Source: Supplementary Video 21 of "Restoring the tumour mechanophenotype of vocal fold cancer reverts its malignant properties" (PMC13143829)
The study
The authors compare non-cancerous human keratinocytes (HaCaT, called NC) with patient-derived vocal fold cancer cell lines from an early (T1) and an advanced (T3) tumour, looking at adhesion, movement and responses to mechanical stimuli.

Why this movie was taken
It belongs to a set in which monolayers of each cell line are filmed with control IgG or with antibodies that block integrins, the receptors that attach cells to extracellular matrix. Here NC (HaCaT) cells are on plastic coated with collagen I and fibronectin, in growth medium with the α6 integrin-blocking antibody P5G10 (10 µg/ml). Single panel, greyscale, label-free transmitted-light images from an Incucyte S3, ×20; no fluorescent marker. Stated interval 10 min for 24 h; the printed clock runs from 0 h to 22 h 40 min in the usable frames. No scale bar. The IgG control is a separate movie. The authors measured motion in such movies by particle image velocimetry.

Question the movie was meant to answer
With α6 integrin blocked, how do cells in the monolayer move over about a day, and do their speed and coordination with neighbours change or stay the same?

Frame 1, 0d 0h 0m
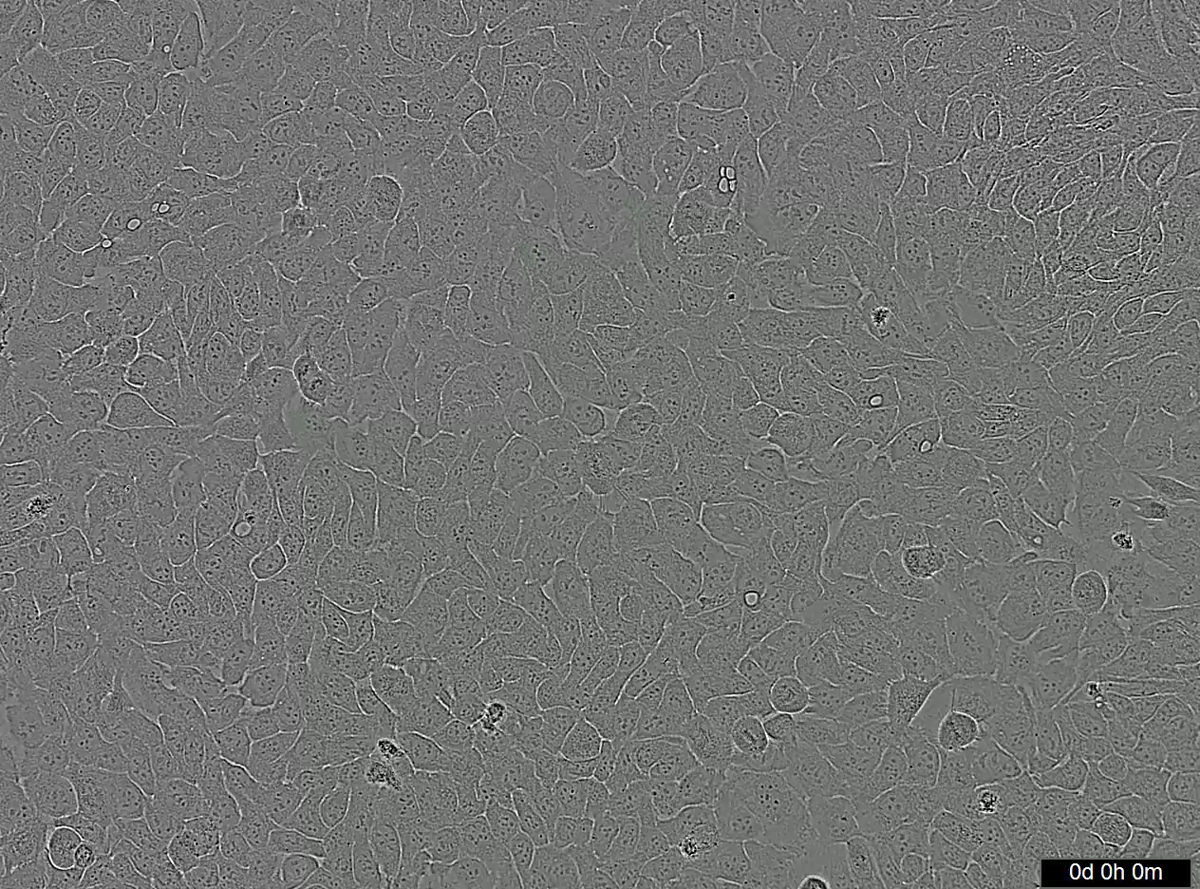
These HaCaT keratinocytes form a nearly complete epithelial sheet, in which each cell is held from the side and from below. In keratinocytes generally, E-cadherin junctions and desmosomes link the actin and keratin networks of neighbours, so a pull by one cell is passed to the next. At the base, α2β1, α5β1 and related integrins grip collagen and fibronectin and provide traction, while laminin-332 is held by two receptors: α6β4, which anchors keratin through hemidesmosomes, and α3β1. The coating here supplies no laminin, but keratinocytes deposit laminin-332 even when α3 and α6 are blocked [PMC3341393]. P5G10 therefore probably acts mainly on adhesion to matrix the cells have made themselves, leaving α3β1 to hold that laminin and the other β1 integrins to hold the coating. The experiment asks whether losing α6 binding frees the sheet to move, weakens its traction or changes how well neighbours move together.

At the start the sheet is cohesive: polygonal cells meet along continuous borders, and α6 blockade has not visibly detached them. Density is uneven, with small, crowded, partly elongated cells in one corner and broad, flat cells elsewhere, which could set up differences in pressure and room to move. A few rounded cells are probably preparing to divide, and scattered dark, granular clumps are probably dying cells or their remains. One still frame cannot show speed or coordination.

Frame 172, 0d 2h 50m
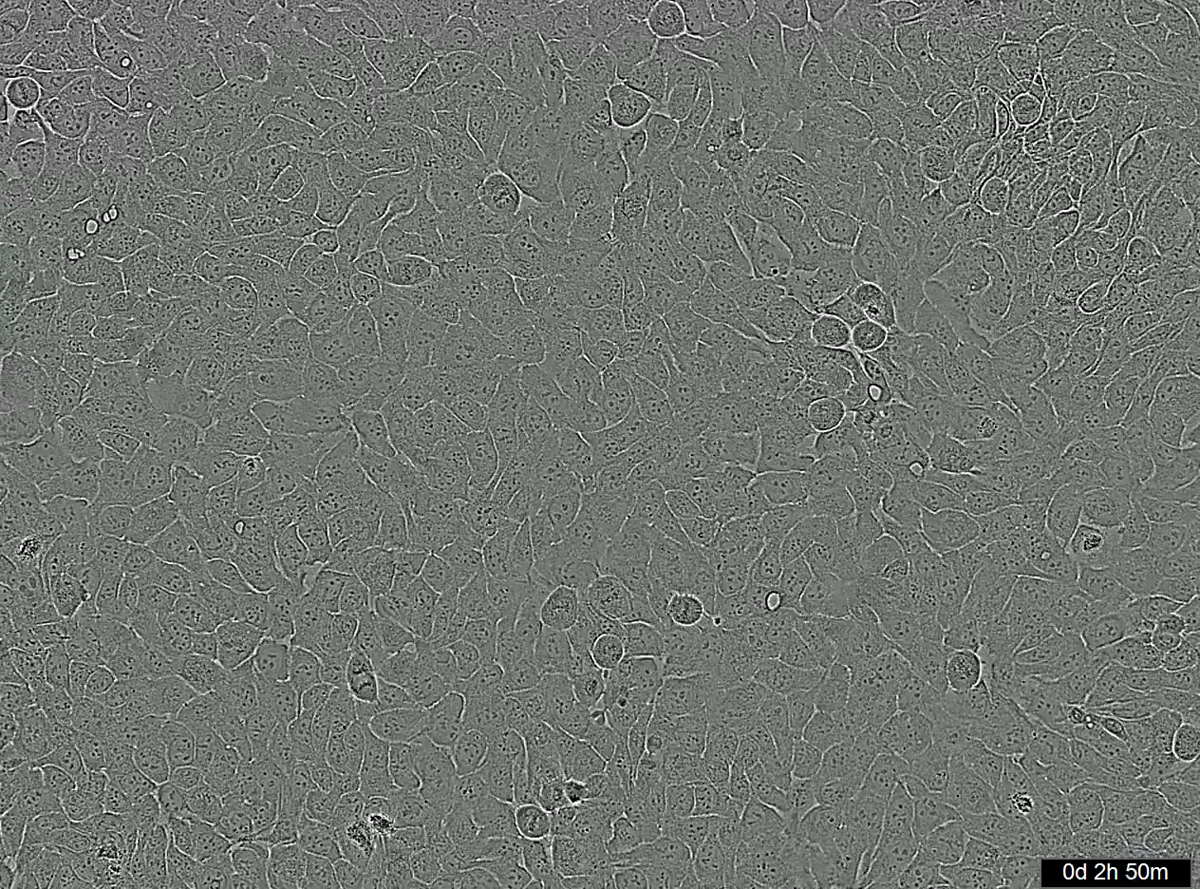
The sheet stays joined while it moves and divides, so nearly three hours of α6 blockade have not pulled it apart. Cells typically end about two-thirds of a cell width from where they began, and about one width or a little more in the fastest streams. Those streams run in different directions: away from the crowded corner along the top of the sheet, outward near its lower edge, and hardly at all in some places. This is local streaming, not one sheet-wide flow.

Neighbours also contract together. Beside the crowded patch, several cells round up side by side from about 2h 20min and stretch the cells around them; the surrounding sheet moves inward until about 2h 40min, and the group is still tight at 2h 50min. Actomyosin pulling through junctions would explain this, although some of the rounded cells may be mitotic.

Mitosis is the fastest change in single cells. The large rounded cell beside the thin or open area became two daughters within 20 minutes, and by 50 minutes that area was covered by spread cells. Others divide across the sheet, some showing a chromosome plate. In mitosis, cells generally reduce their grip on matrix while strengthening adhesion to neighbours [PMC10104879], and daughters must then re-adhere, here probably through β1 integrins bound to collagen and fibronectin.

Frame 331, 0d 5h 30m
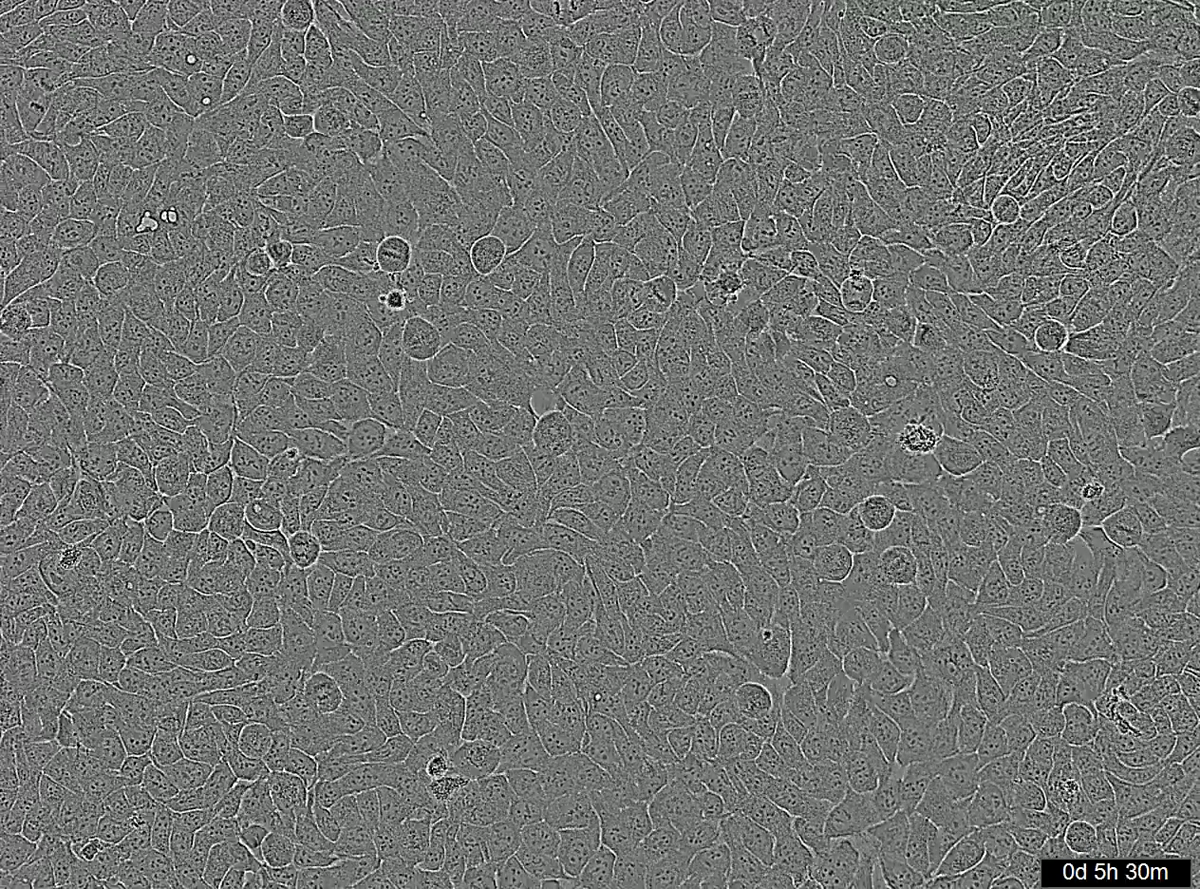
The sheet is moving more collectively. Remains carried on several parts of one half have shifted about one to two cell widths the same way, toward the side with the crowded corner, mostly after 4 h. Some markers in the other half moved less or along a different axis, so stage drift alone cannot explain this. These cells probably still get traction from β1 integrins, while junctions pass pulls between neighbours. In the crowded patch, narrower, more aligned cells are consistent with compression as the sheet converges, though local division or overlap could do the same.

Beside that patch, neighbours cover the thin, pale area by about 4 h 30 min. Below it, one cell turns granular by 3 h 40 min and contracts into a blebbed clump by 5 h 30 min, probably apoptosis, while surrounding cells stay joined. Mitotic cells continue to round up and divide, so cell renewal and death both add local flows. Whether α6 blockade changes speed or coordination needs the IgG comparison.

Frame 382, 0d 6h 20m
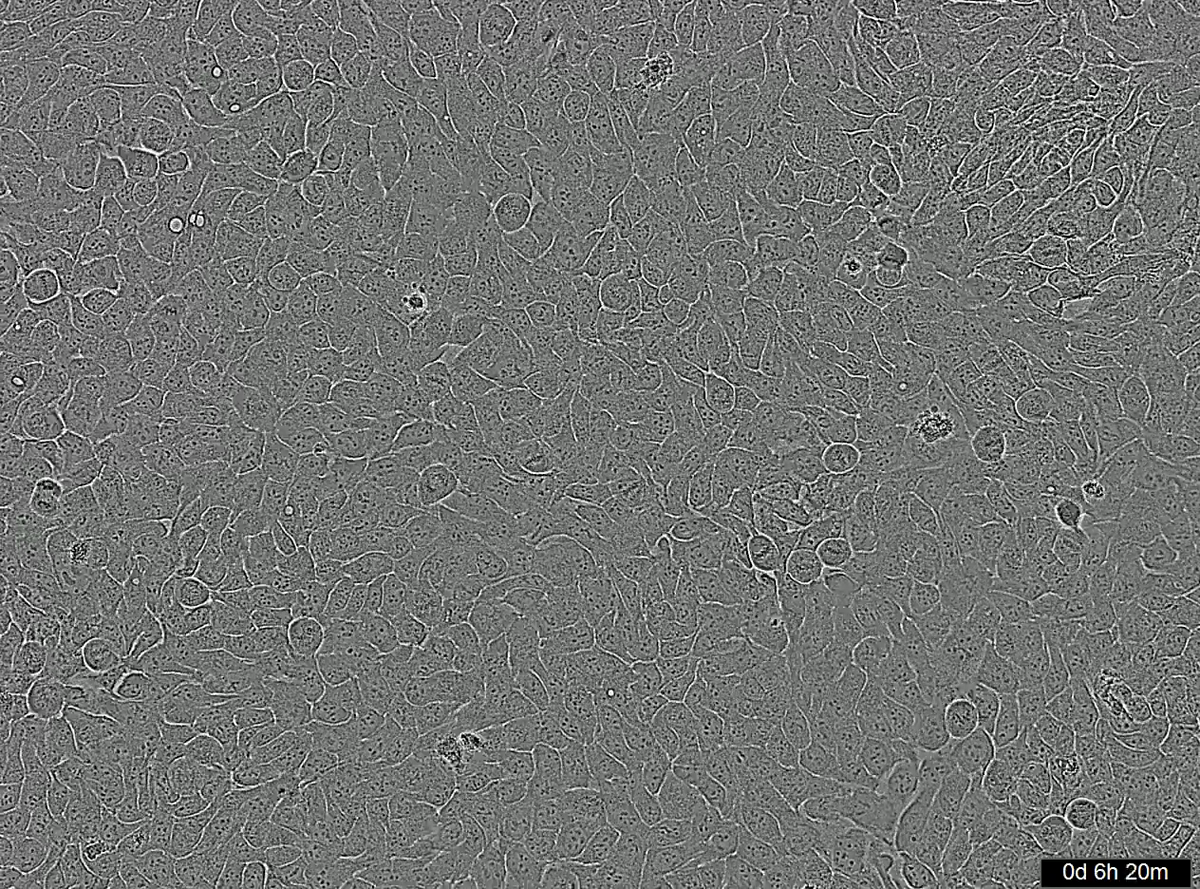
The sheet keeps streaming as a connected layer, with speed and direction that vary by region. On the side away from the crowded corner, cells shift about half a cell width toward that corner's side. Near the far edge, some move along the perpendicular axis, while one clump below the crowded patch hardly moved. This fits local, neighbour-coupled flow better than stage drift. One granular clump appears within 10 minutes over intact cells, so it probably landed there; only remains that move with the cells beneath are useful flow markers.

Division adds faster local motion. The cell with a clear chromosome plate at 5h 30min split within 10 minutes, as did two rounded cells lying close together below the crowded patch, and daughters soon flattened back into the sheet. Another showed a plate at 6h and was cleaving by 6h 20min. Re-spreading therefore continues under α6 blockade, probably through β1 integrins on the coating.

A second kind of movement is a shared contraction. Below the crowded patch, toward mid-sheet, neighbours move inward and by 6h 20min are drawn out around a few rounded cells. Small thin patches also open among stretched cells near the lower edge, plausibly where such pulling and mitotic rounding briefly outpace spreading, but the sheet does not tear.

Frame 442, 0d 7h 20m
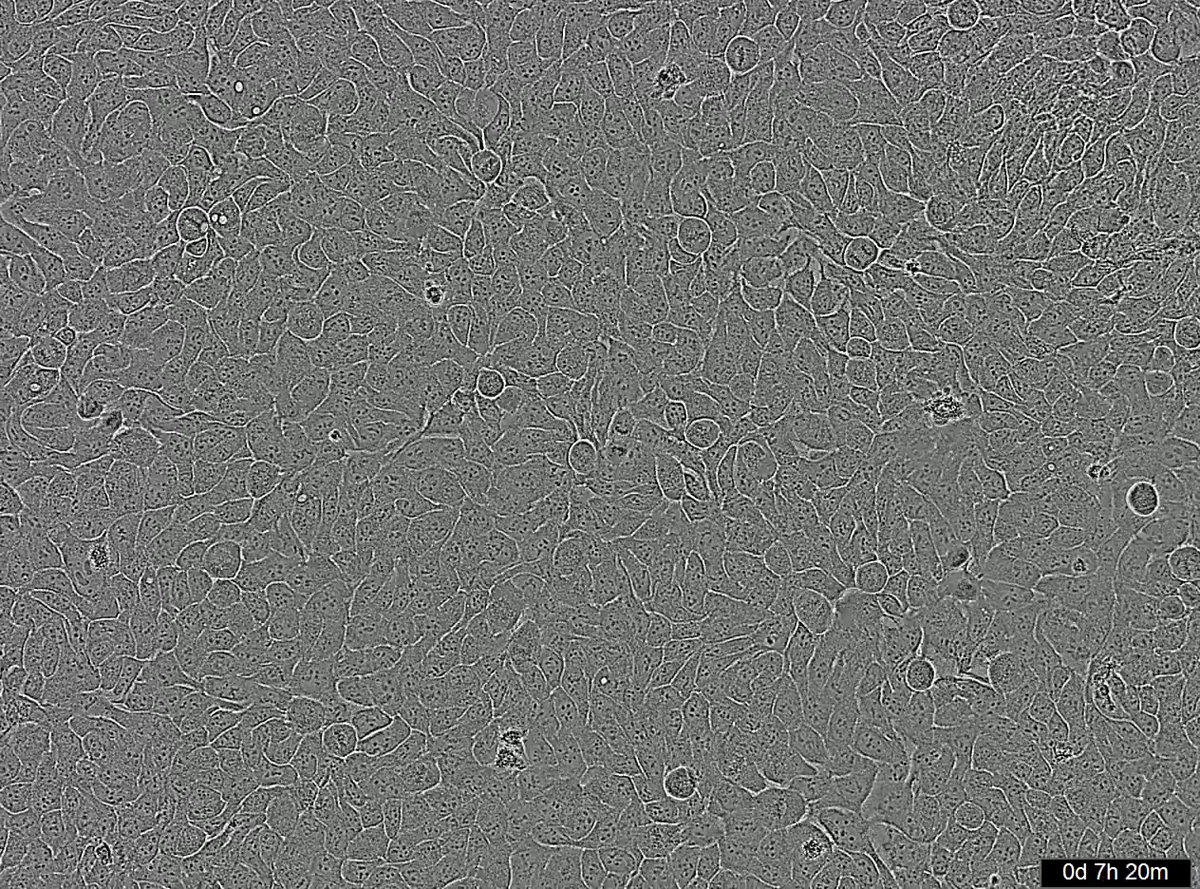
The sheet keeps streaming locally while groups of neighbours begin to pull together in stars. In the half away from the crowded corner, cells shift about half a cell width toward that corner's side; the clump near the lower edge travels more than one width, so it is probably slipping over the cells beneath. Nearer the crowded patch, one clump travels about one and a half cell widths the same way, while another a few cells below drifts half a width or less, mainly along the perpendicular axis. Neighbours are therefore probably sliding past one another as well as moving together.

By 7h to 7h 20min, cells are drawn out around rounded cells at two well-separated places: beside the crowded patch, where narrow gaps open, and in the other half of the sheet. Actomyosin tension passed through junctions would explain these stars, whether or not the central cell is mitotic. The earlier thin patch beside the crowded cells has closed by 6h 50min, so small gaps are repaired under α6 blockade.

Mitosis shows that adhesion is still being remade. Two compact dark cells flatten away within 10 minutes, and similar dark pairs appear at 7h 20min where rounded cells stood, so these are probably new daughters. Below the patch, another cell rounds by 7h and stays rounded for 20 minutes.

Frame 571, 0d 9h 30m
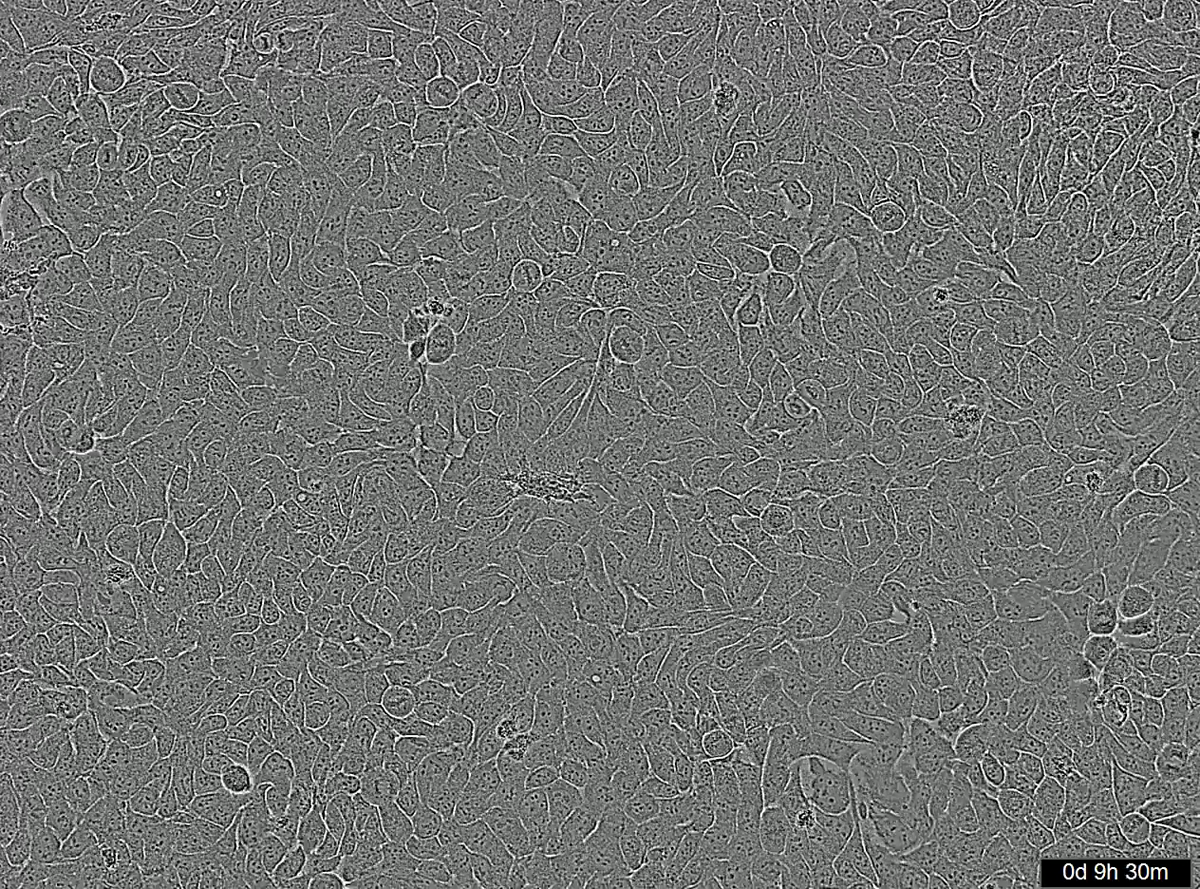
The sheet is still streaming, but the flow is less uniform than before. It is strongest in a band along the top that runs toward the crowded corner: one clump there drifts about one and a half cell widths in 130 minutes. Another clump beside the crowded patch moves about one width diagonally. Cells in the lower middle shift less than a width, mostly toward the sheet's interior, and some hardly move. Neighbour coupling therefore probably holds over limited distances, with shear or convergence between streams.

Local contraction and cell rounding still open gaps. A thin space appears beside a clump by 8h 20min, with a cell rounding next to it by 8h 40min. By 9h the space has closed, and by 9h 30min several rounded bodies sit there, perhaps new daughters with a dying neighbour. Elsewhere, neighbours are drawn toward a rounded cell near the top at 8h 40min and toward a pair beside the crowded patch by 9h 30min, so the stars keep arising at new sites. Near the opposite edge, a rounded cell at 9h gives way to a tight rounded cluster, which could be fresh divisions, a shared contraction or both. Repair persists after nine hours of α6 blockade. The granular streak newly seen mid-sheet could be a dead cell or settled debris.

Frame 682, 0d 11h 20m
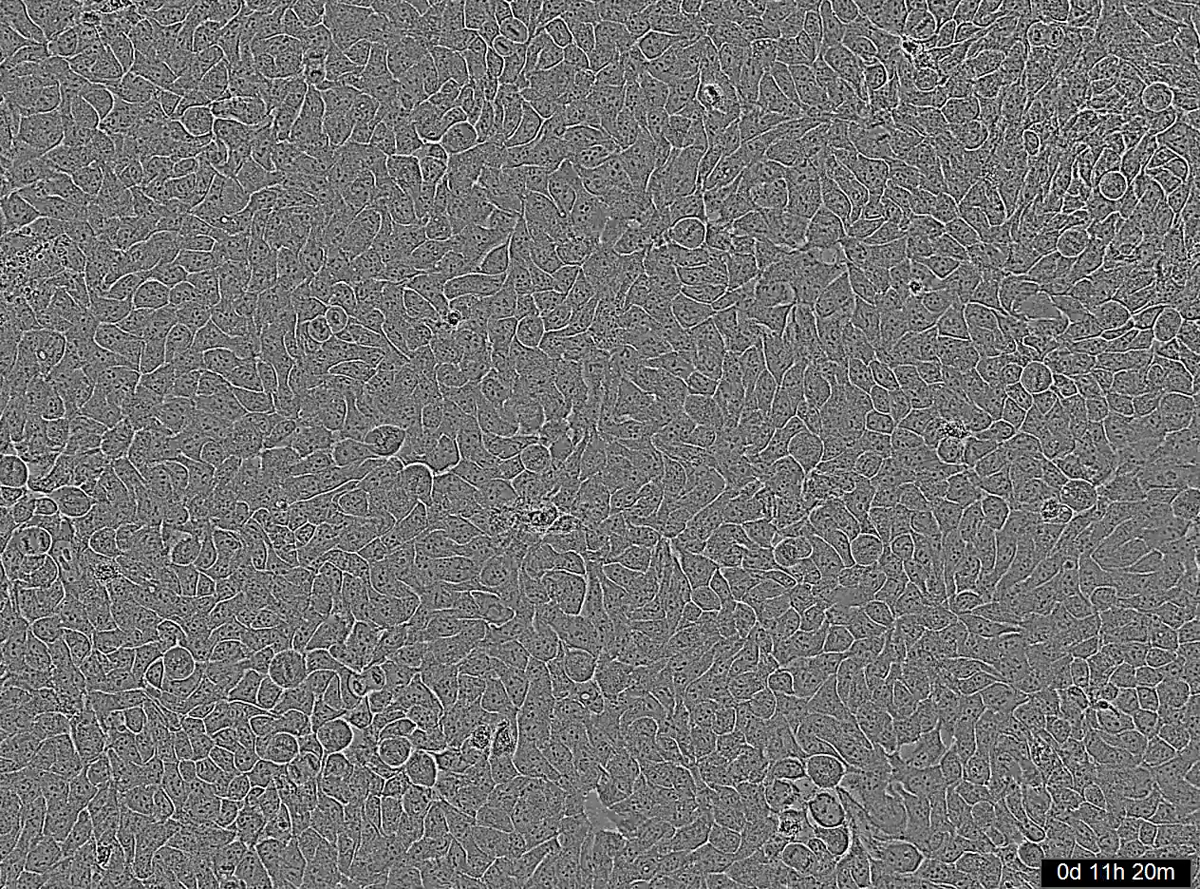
The sheet's flow has partly reversed. The clump near its top keeps edging toward the crowded corner's side until about 10h 40min, then backs up about half a cell width by 11h 20min. Remains just beside and below the crowded patch move away from it, by over one cell width for the one near the far edge. The mid-sheet streak and the cells around it shift about one width, mainly toward the lower edge, while a clump on the opposite side creeps the other way, so stage drift cannot explain all this. Pressure built up in the crowded patch may now be pushing cells back out, though changing traction among neighbours could also redirect them.

Short-lived contractions continue within this flow. Neighbours crowd around rounded cells below mid-sheet on both sides from about 10h 20min to 11h, and by 11h 20min new groups have gathered near the lower edge; the earlier ones loosen as these form. Actomyosin pulling through junctions is a likely cause, with mitotic rounding contributing.

Rounded cells also re-spread. The tight cluster near the far edge flattens by about 10h 20min, and the rounded bodies beside the granular clump disappear into the sheet, leaving remains; this supports the daughters-plus-dying-neighbour reading. A thin patch opens below the crowded corner, yet the layer stays joined.

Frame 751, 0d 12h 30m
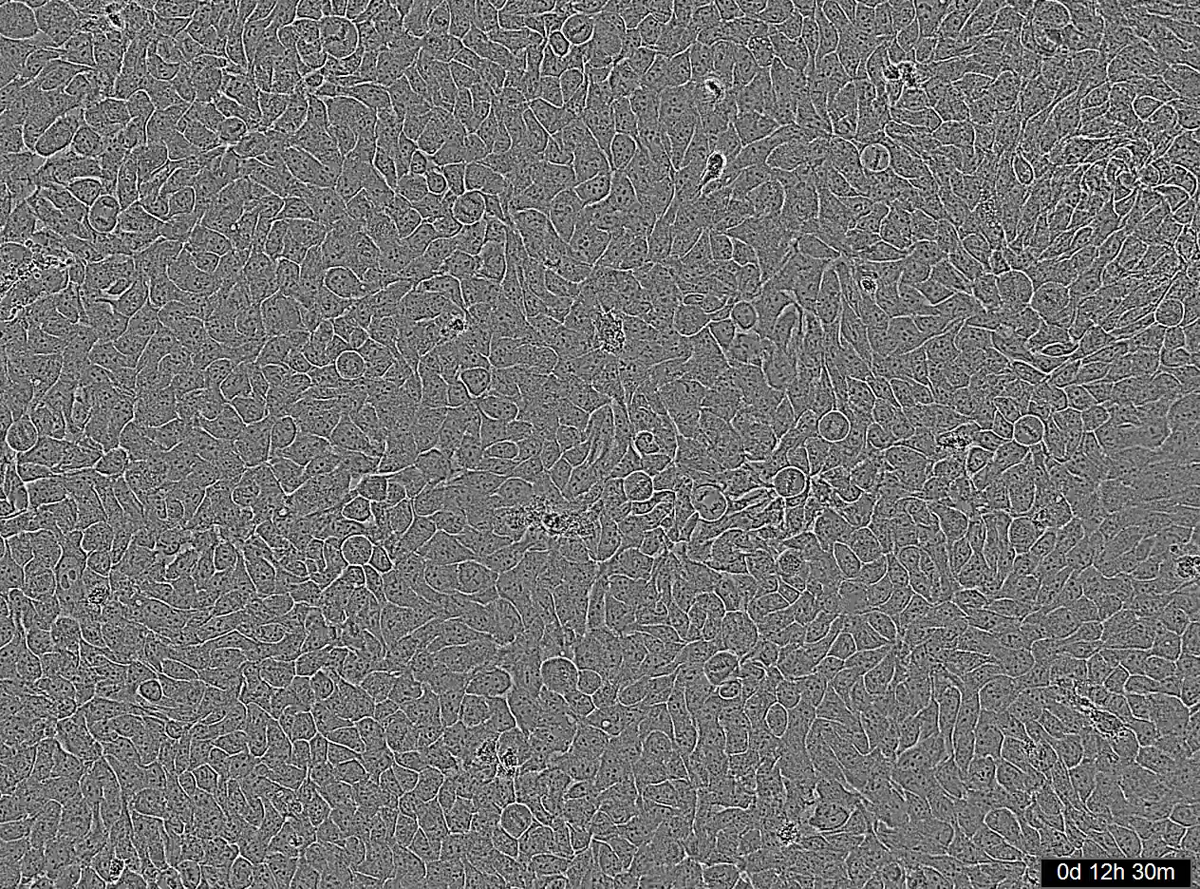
The sheet keeps contracting at several short-lived foci, which open and close small gaps without tearing it, while the earlier large streams weaken. Between the mid-sheet and the crowded patch, neighbours draw out radially around a rounded cell, forming a star clearest from 11h 40min to 12h. The sheet around it moves inward from about 11h 20min to 11h 40min and outward after 12h, so the star is a real pull and release. Another focus, far from that patch, peaks near 11h 50min; the cluster near the lower edge loosens after 12h as a new one forms mid-sheet. Actomyosin tension carried through junctions probably pulls these neighbours inward. Some central cells are probably mitotic, but whole groups rounding and relaxing together suggest that mitosis alone is not the cause. Pulsed signalling such as ERK waves is possible but invisible here.

Nearby flow fits this pull: a clump between the star and the crowded patch moves over a cell width toward it, and one above the star nearly a width; others, including the clump followed near the top, barely move. The thin patches at the lower edge and below the crowded corner close, so re-spreading persists under α6 blockade. Two new granular clumps could be dying cells or settled remains.

